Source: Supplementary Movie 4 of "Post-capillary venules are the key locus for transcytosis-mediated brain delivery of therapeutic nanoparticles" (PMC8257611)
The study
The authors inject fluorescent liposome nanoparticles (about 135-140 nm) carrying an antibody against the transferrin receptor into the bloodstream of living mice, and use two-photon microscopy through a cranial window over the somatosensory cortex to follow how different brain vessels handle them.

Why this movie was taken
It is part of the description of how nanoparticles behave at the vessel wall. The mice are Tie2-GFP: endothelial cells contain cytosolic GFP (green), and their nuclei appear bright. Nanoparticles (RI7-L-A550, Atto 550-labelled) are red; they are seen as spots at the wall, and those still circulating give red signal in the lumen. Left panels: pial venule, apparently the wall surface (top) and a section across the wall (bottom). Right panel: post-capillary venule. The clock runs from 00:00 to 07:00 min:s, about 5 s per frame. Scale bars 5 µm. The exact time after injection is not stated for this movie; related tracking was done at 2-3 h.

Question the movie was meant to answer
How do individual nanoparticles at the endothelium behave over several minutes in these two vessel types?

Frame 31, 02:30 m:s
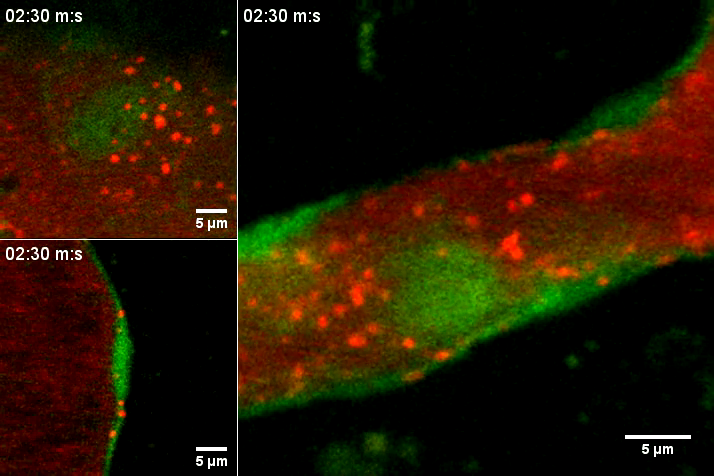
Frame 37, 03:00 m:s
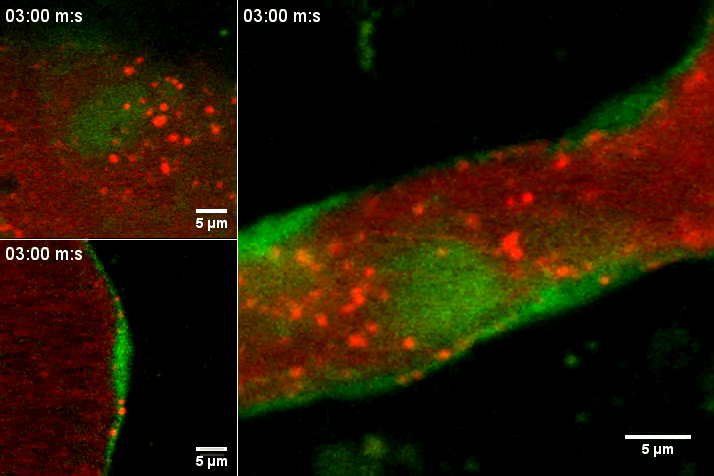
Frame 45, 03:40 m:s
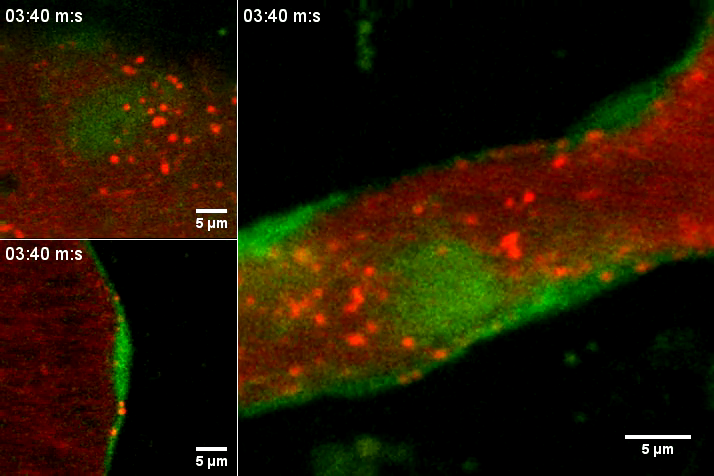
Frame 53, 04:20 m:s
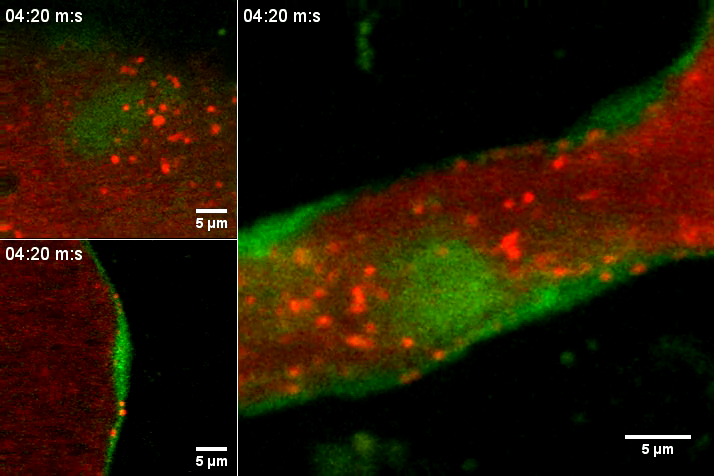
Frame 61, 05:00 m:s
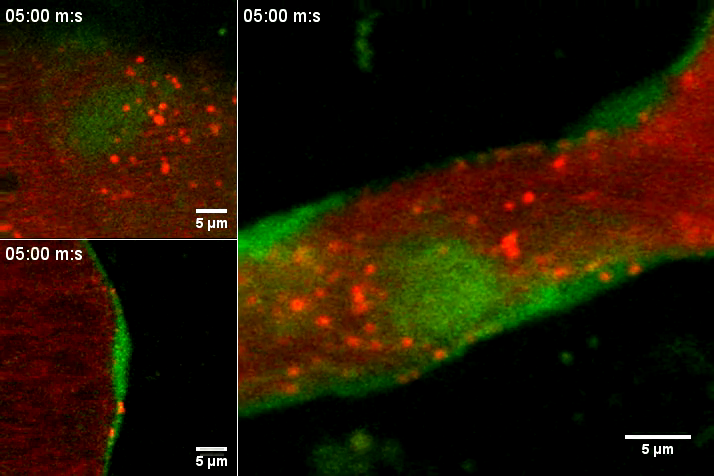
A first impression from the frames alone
One bright particle is replaced by several dimmer, outward-moving ones, on only one side of the nucleus. Seen: for about 2.5 min one bright spot sits beside the bulge. It stretches along the wall, and by about 04:00-04:35 that flank carries several dimmer spots strung outward, with a stop-and-go leader. The particles on the other flank of the same bulge stay within about 1-1.5 µm of their places. Known: sorting endosomes can divide and be carried by motors. Inference: one carrier may have held several liposomes and divided its cargo, or a clump on the surface may have broken up. The one-sidedness argues against wall motion or general heating and suggests that carriers on the two flanks are in different states, or lie on either side of a cell border.

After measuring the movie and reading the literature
Bright nanoparticle spot splits, light roughly conserved
In the wall of a living mouse brain vein, one bright "nanoparticle" spot pulls apart into two roughly equal spots with almost no change in total light, so it most likely already held at least two units; this is one measured event, and the claim that only one side of the nucleus is active is wrong.

Endothelial cells sort swallowed cargo by moving, joining and dividing vesicles. The first reader saw one bright nanoparticle spot beside an endothelial nucleus give way to dimmer spots, and suggested that one carrier divided, on one side of the nucleus only.

What would decide the mechanism cannot be run here: there is no membrane label, surface quencher, z-stack, junction label or unsaturated raw image. What can be tested is whether the split is real and whether light is conserved.

The split is real, for 1 of 6 spots followed on this wall. A drift-corrected kymograph shows a spot in place for 31 frames, a stretch, and two tracks from frame 35. The leader covers about 3.1 µm in 30 s, falls back about 1.3 µm, then steps outward with pauses. The trailer first goes inward, then outward. Drift is below a pixel until frame 61 and no frames repeat.

The reader's refutation test was a jump in total light. With fits that allow for saturation, the flank's light relative to the bright opposite pair averages 0.52 before and 0.49 after, with dips to 0.40. There is no upward jump, and the two parts are within about 1.45:1 in 12 of 13 fitted frames. The parent's light is extrapolated from a saturated image, which weakens this.

The spot was elongated throughout the preceding 2.5 minutes, matching two sources about 0.54 µm apart; the paper's stated resolution is 0.53 µm. This is only weak support: 3 of 5 fitted spots are elongated and one of them never splits. I put "at least two units in one spot" at about 80%, two neighbouring carriers at about 50% and division of one carrier at about 25%. A further break-up of the trailer is possible; transfer of a fragment to the leader is not established.

The one-sidedness fails. A spot on the far half of the nuclear bulge moves about 2 µm in the same period, the opposite pair closes up, and the outer spot there stretches and dims. The source figure's arrowheads mark movement on exactly that flank.

One more split is seen in the surface panel of this movie. Movies 5 and 6 were viewed but could not be scored.

The paper uses the movie for motility, treats puncta as single nanoparticles and tells reviewers that close particles can look merged. Multi-particle vesicles are known in cultured cells. What is left is one measured separation: a caution that at least this bright spot was probably not a single nanoparticle.

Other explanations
(1) Division of one carrier/endosome: for: stretch, near-equal daughters, conserved light. Against: none decisive; prior elongation fits an elongated carrier or two neighbours. ~25%.
(2) Clump on the luminal surface breaking up: for: not excluded, no quencher. Against: reversal, stop-and-go, and the trailer first going the opposite way. ~5-8%.
(3) Arrival from blood or another plane while part of the bright spot leaves: for: light dips at frames 39-41 and 44 allow some axial movement; parent light is extrapolated. Against: continuous tracks, no upward jump. ~10%.
(4) Drift, focus or display artefact: against: sub-pixel drift at the split, neighbours and GFP wall steady. ~3%.
One-sided cell state or cell border: contradicted by movement on the other half; no junction label.

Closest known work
Nearest: PMC8257611 (opened, source): same movie; motility, sub-resolution merging and convergence of a pair on the other flank. What is left as new: one separation event with light accounting.
PMC6538724 (opened, passages): cultured epithelial cells, distribution of nanoparticle dose per endosome; same idea of multi-particle vesicles, no splitting in brain endothelium in the passages read.
PMC5940692 (opened, passages): brightness counting of quantum dots per cluster in cultured cells; same logic, different system.
PMC9608573 (opened, passages): review of TfR-targeted nanoparticles at the blood-brain barrier; no splitting found.
PMC9274145, PMC9359993 (abstracts only): endosome fission and kiss-and-run cargo flow; known general mechanism.

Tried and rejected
Rejected: one-sidedness; drift, repeated frames; an upward light jump. Withdrawn: handover of a fragment from trailer to leader (leader light not steady), and elongation as specific evidence for a double (3 of 5 spots elongated, one of which did not split). Raw window sums set aside because the parent is saturated, though both raw and fitted values are reported. Surface-panel daughter photometry failed: one fit locked onto a neighbour, so only the patch sum is used. Movies 5 and 6 viewed but not measured. Eight literature searches found no report of conserved splitting in brain endothelium in vivo; a limited search of titles and abstracts.

